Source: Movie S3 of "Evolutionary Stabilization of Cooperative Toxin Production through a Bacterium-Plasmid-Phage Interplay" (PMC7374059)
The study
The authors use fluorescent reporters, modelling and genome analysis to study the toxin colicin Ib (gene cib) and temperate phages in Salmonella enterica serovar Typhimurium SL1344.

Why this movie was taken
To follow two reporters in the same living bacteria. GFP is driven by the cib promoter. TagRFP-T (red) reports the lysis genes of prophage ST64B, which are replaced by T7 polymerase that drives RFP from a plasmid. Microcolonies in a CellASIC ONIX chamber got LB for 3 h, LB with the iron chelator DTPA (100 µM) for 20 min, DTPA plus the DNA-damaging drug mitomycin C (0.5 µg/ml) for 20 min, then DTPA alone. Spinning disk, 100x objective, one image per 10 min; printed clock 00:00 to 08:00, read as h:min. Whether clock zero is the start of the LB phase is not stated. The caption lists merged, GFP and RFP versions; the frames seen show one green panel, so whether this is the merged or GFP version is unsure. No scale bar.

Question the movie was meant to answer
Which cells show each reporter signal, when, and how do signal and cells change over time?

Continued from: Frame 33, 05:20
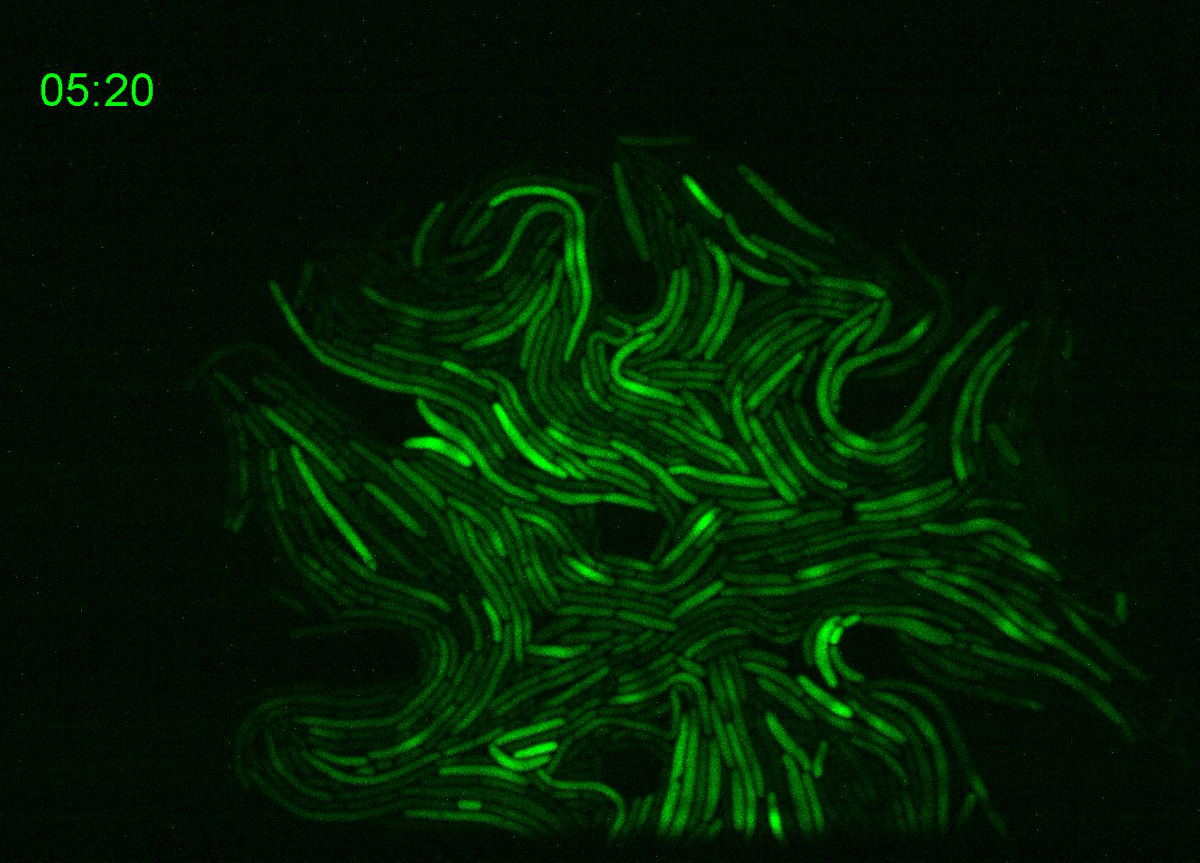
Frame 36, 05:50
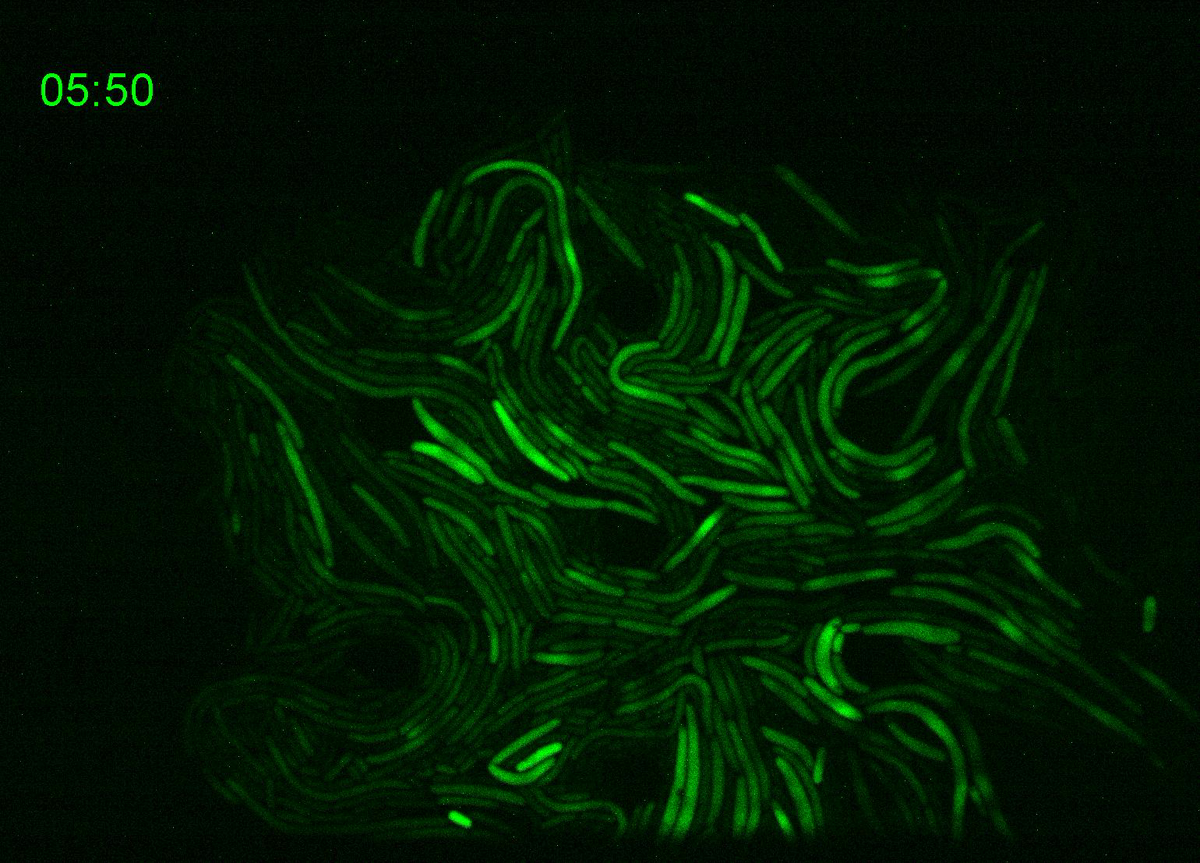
The *Salmonella* population is beginning to split: many cells now lose GFP concentration while a minority keep it high. Cells in the lower-left arm and along the left flank dim by about a fifth from 05:20 to 05:50, while the strongest filaments lose a tenth or less, yet the arm pushes outward and closes around the neighbouring post. Growth is therefore probably diluting GFP faster than cib expression replaces it. Many of these dim cells look like chains of short rods, as do those between the bright filaments above the central gap, suggesting that division is resuming.

Repair after mitomycin C washout would explain both changes: RecA activity falls, LexA returns and FtsZ is released, even if Fur remains relieved. The left-flank pair and the S-bent leader stay bright and long, probably because their damage persists. Their small dip is shared across much of the field, so focus or illumination probably explains it.

One cell departs from this pattern. The inner filament of the upper-left hook loses more than half its GFP in 30 min while the outer filament lying against it stays bright, which could be leakage, fast dilution or tilting out of focus. A very short rod near the lower edge does the opposite: it doubles its GFP without growing. No bright cell vanishes outright; lysis among dim cells could be missed.

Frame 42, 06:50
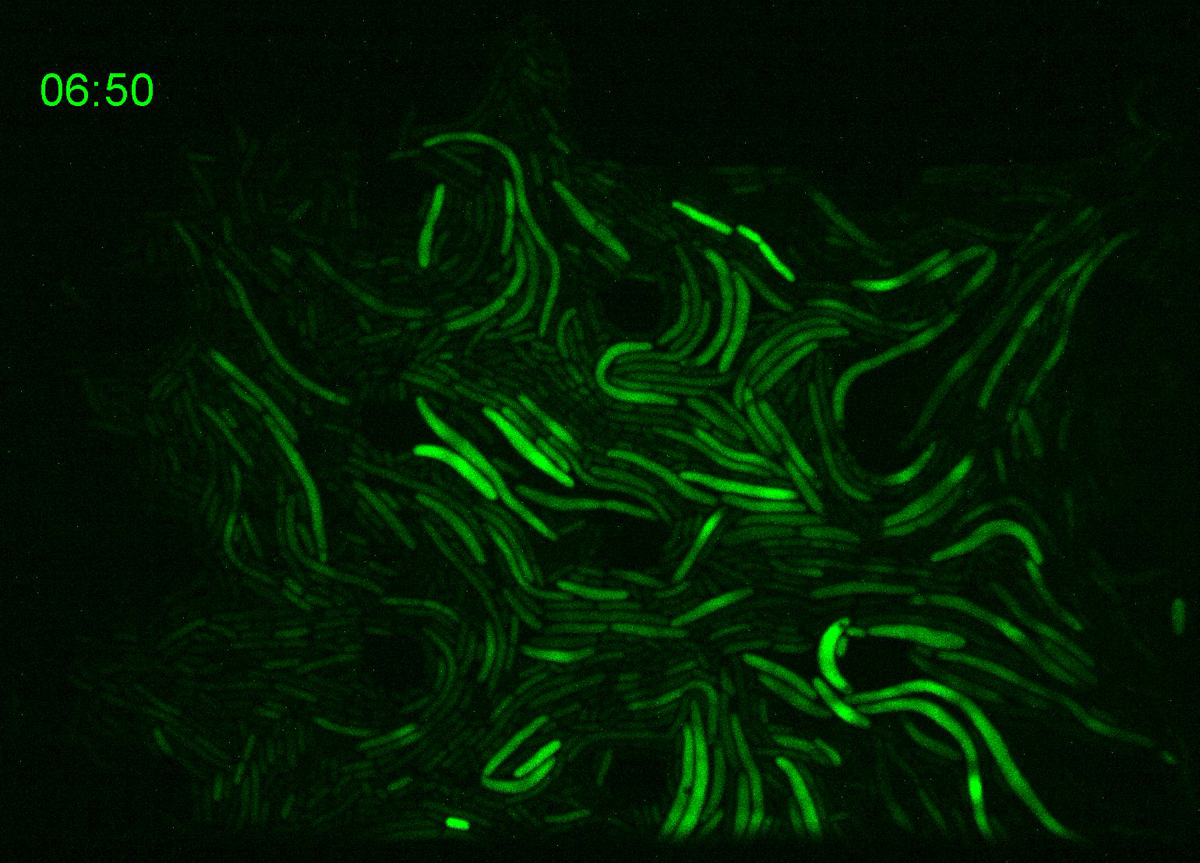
The *Salmonella* cells now show two broad behaviours, with many intermediates. Most cells have resumed division and are diluting their GFP, while a minority remain long and rich in cib product. Recovery is clearest in the lower-left arm, where filaments wrapped around the post give way from about 06:00 to a loose fan of dim, separate short rods. This supports DNA repair, with LexA returning and SulA no longer blocking FtsZ. The two filaments curving below the right-hand post lengthen and brighten about twofold, so cib synthesis there must outpace growth, probably under persistent SOS, although coming into focus may add to the gain.

Some cells are probably lysing. The already fading inner filament of the upper-left hook disappears between 06:00 and 06:10 while the outer one stays. Between 06:30 and 06:40, the two dimmer cells flanking the bright crescent beside the right-hand post and filaments lining the large upper-right gap vanish or fade abruptly, and they do not return at 06:50 while neighbours stay bright. That is too sudden for dilution. In a wild-type sister movie with its prophages intact, a bright filament goes in one step and the transmitted light shows the cell itself gone; most bright filaments followed in the prophage-free control persist or divide. Phage-driven lysis is therefore plausible, perhaps from a prophage other than ST64B, but detachment or defocus is possible here.

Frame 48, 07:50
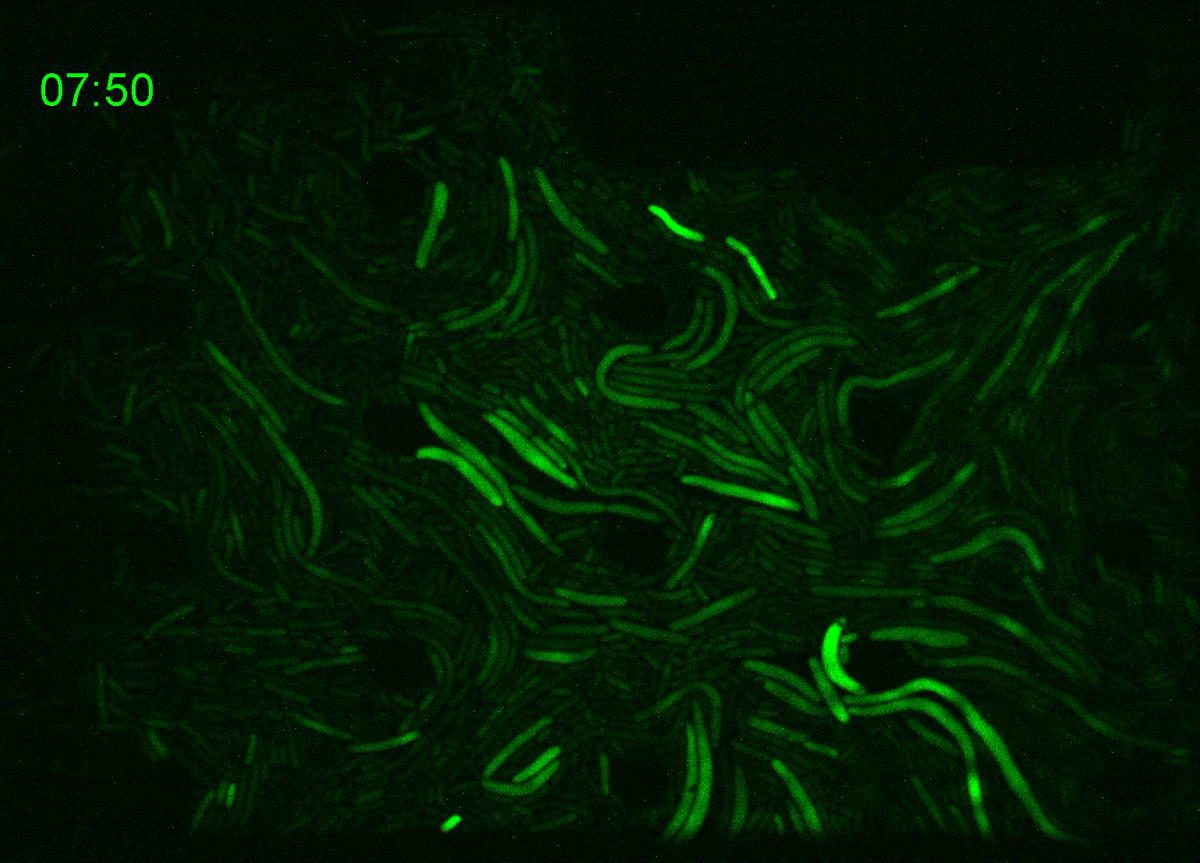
The long, cib-rich filaments have largely stopped growing, and single members are dropping out, while recovered *Salmonella* keep dividing around them. The S-bent cell, the two short bright filaments at the upper edge and the crescent cell hold nearly the same length from 06:50 to 07:50, while dim short rods fill more of the spaces between the filaments. Most filaments also lose GFP, mainly after 07:10, down by roughly a third at 07:40. Without growth this is not dilution, so cib synthesis has probably fallen below GFP loss, with bleaching contributing. The crescent cell and the upper-edge filaments stay brightest, though saturation in the crescent could hide a decline.

The case for lysis strengthens. Much of the hook beside the upper-right gap is gone by 07:10, a thick filament in the curved bundle below the upper-edge pair disappears between 07:30 and 07:40, and the upper-left arch goes between 07:40 and 07:50, each while close neighbours persist. Such selective, abrupt loss fits bursting, perhaps by another SOS-induced prophage, but detachment remains possible. Most filaments have not lysed.

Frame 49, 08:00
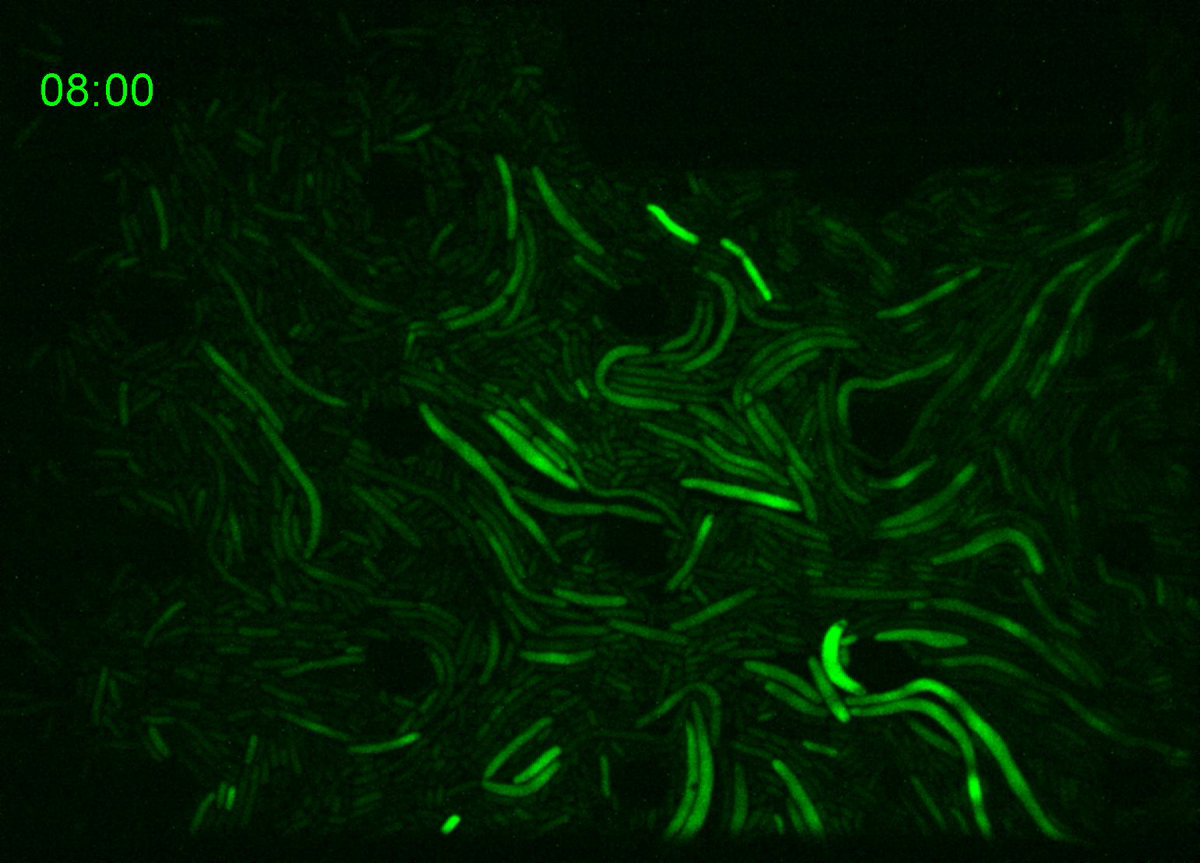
Two more cib-rich filaments are lost in this last step, while the rest of the *Salmonella* population barely changes. The broad filament left of the central bundle, one of the left-flank pair that led the GFP rise early on, and the isolated one in the upper left, both intact at 07:50, are gone at 08:00. The filament lying against the first keeps its place and GFP, so defocus, bleaching or general flow cannot easily explain the loss. Envelope rupture releasing GFP, and with it any colicin Ib, fits best, although detachment of single cells remains possible.

ST64B lacks its lysis genes here, so another SOS-induced prophage is a likely cause. High cib expression alone does not set the timing: the crescent cell and the two upper-edge filaments are brighter yet persist, and the S-bent leader, about as bright as the lost filament, persists too.

Overall, cib came on in nearly all cells, stayed high in a filamentous minority, and some of those later vanished abruptly. This version carries no TagRFP-T signal, so it cannot say whether they had also induced ST64B.

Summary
*Salmonella* represses cib through Fur while iron is plentiful and through LexA while DNA is intact (known from other work, PMC4675545). The cells grew with almost silent cib until about 03:00, apart from one cell that switched it on at about 02:00 and became a filament, probably through spontaneous SOS. From 03:20 to 04:10 nearly all visible cells turned cib on. Sister movies of the same protocol print DTPA from 03:00 and mitomycin C from 03:20 to 03:40 and show the same GFP onset, so Fur relief probably came first and LexA cleavage reinforced it.

By 04:50 most cells had become filaments, probably because SOS-induced SulA blocked FtsZ, and GFP rose again until about 05:20. The population then diverged. Most cells diluted their GFP and returned to short, dividing rods by 06:50, which suggests DNA repair, while a minority stayed long and kept gaining GFP until about 07:00. From 06:00 to 08:00 some of these filaments vanished within single 10-min steps beside intact neighbours. Lysis is likely, but detachment is not excluded.

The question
The movie answers this partly. For cib it is fairly clear: near silence at 00:00, one expressing filament at 03:00, nearly every visible cell by 04:10, filamentation by 04:50, uneven expression by 05:50, and bright filaments among dim, dividing rods at 08:00. It does not separate the effects of DTPA and mitomycin C, because they came only 20 min apart. The medium times are taken from the sister movies, since this one has no labels.

For ST64B it gives no answer. This is the GFP version, with no TagRFP-T signal recorded in it, so the absence of that signal says nothing about prophage induction. Whether one cell runs both programmes, and whether the cells that vanished had done so, needs the RFP or merged version.

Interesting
1. Abrupt loss does not follow cib level: the crescent cell and the two upper-edge filaments outlast dimmer ones that disappear between 06:00 and 08:00, yet one of the earliest cib leaders is lost at the last step. In a wild-type sister movie a bright filament vanishes in the same way and the cell itself is gone in transmitted light, while most bright filaments followed in the prophage-free control persist or divide. Lysis timing may depend on another prophage rather than on colicin. Confidence is moderate for the pattern, low to moderate for the cause. Test by deleting the remaining prophages and adding a membrane-permeability dye.

2. The same treatment gave opposite fates. Recovered rods surround persistent filaments from 06:50, perhaps reflecting different numbers of DNA crosslinks or chromosome copies at exposure. GFP levels spread continuously between the extremes, in keeping with other work that found no bimodal cib expression in bulk cultures (PMC4675545). Confidence is high for the difference in fate, low for the reason. Test by tracking lineages with a RecA or DNA-damage reporter and a nucleoid marker.

3. A short rod near the lower edge doubles its GFP between 05:20 and 05:50 and then stays very bright until 08:00 with no gain in length. It can be followed as one object in every frame, so it stopped growing but kept its GFP, and high cib product does not require filamentation. Confidence is moderate, since part of a cell may be out of focus. Test with phase contrast, a viability dye and a constitutive fluorescent protein.

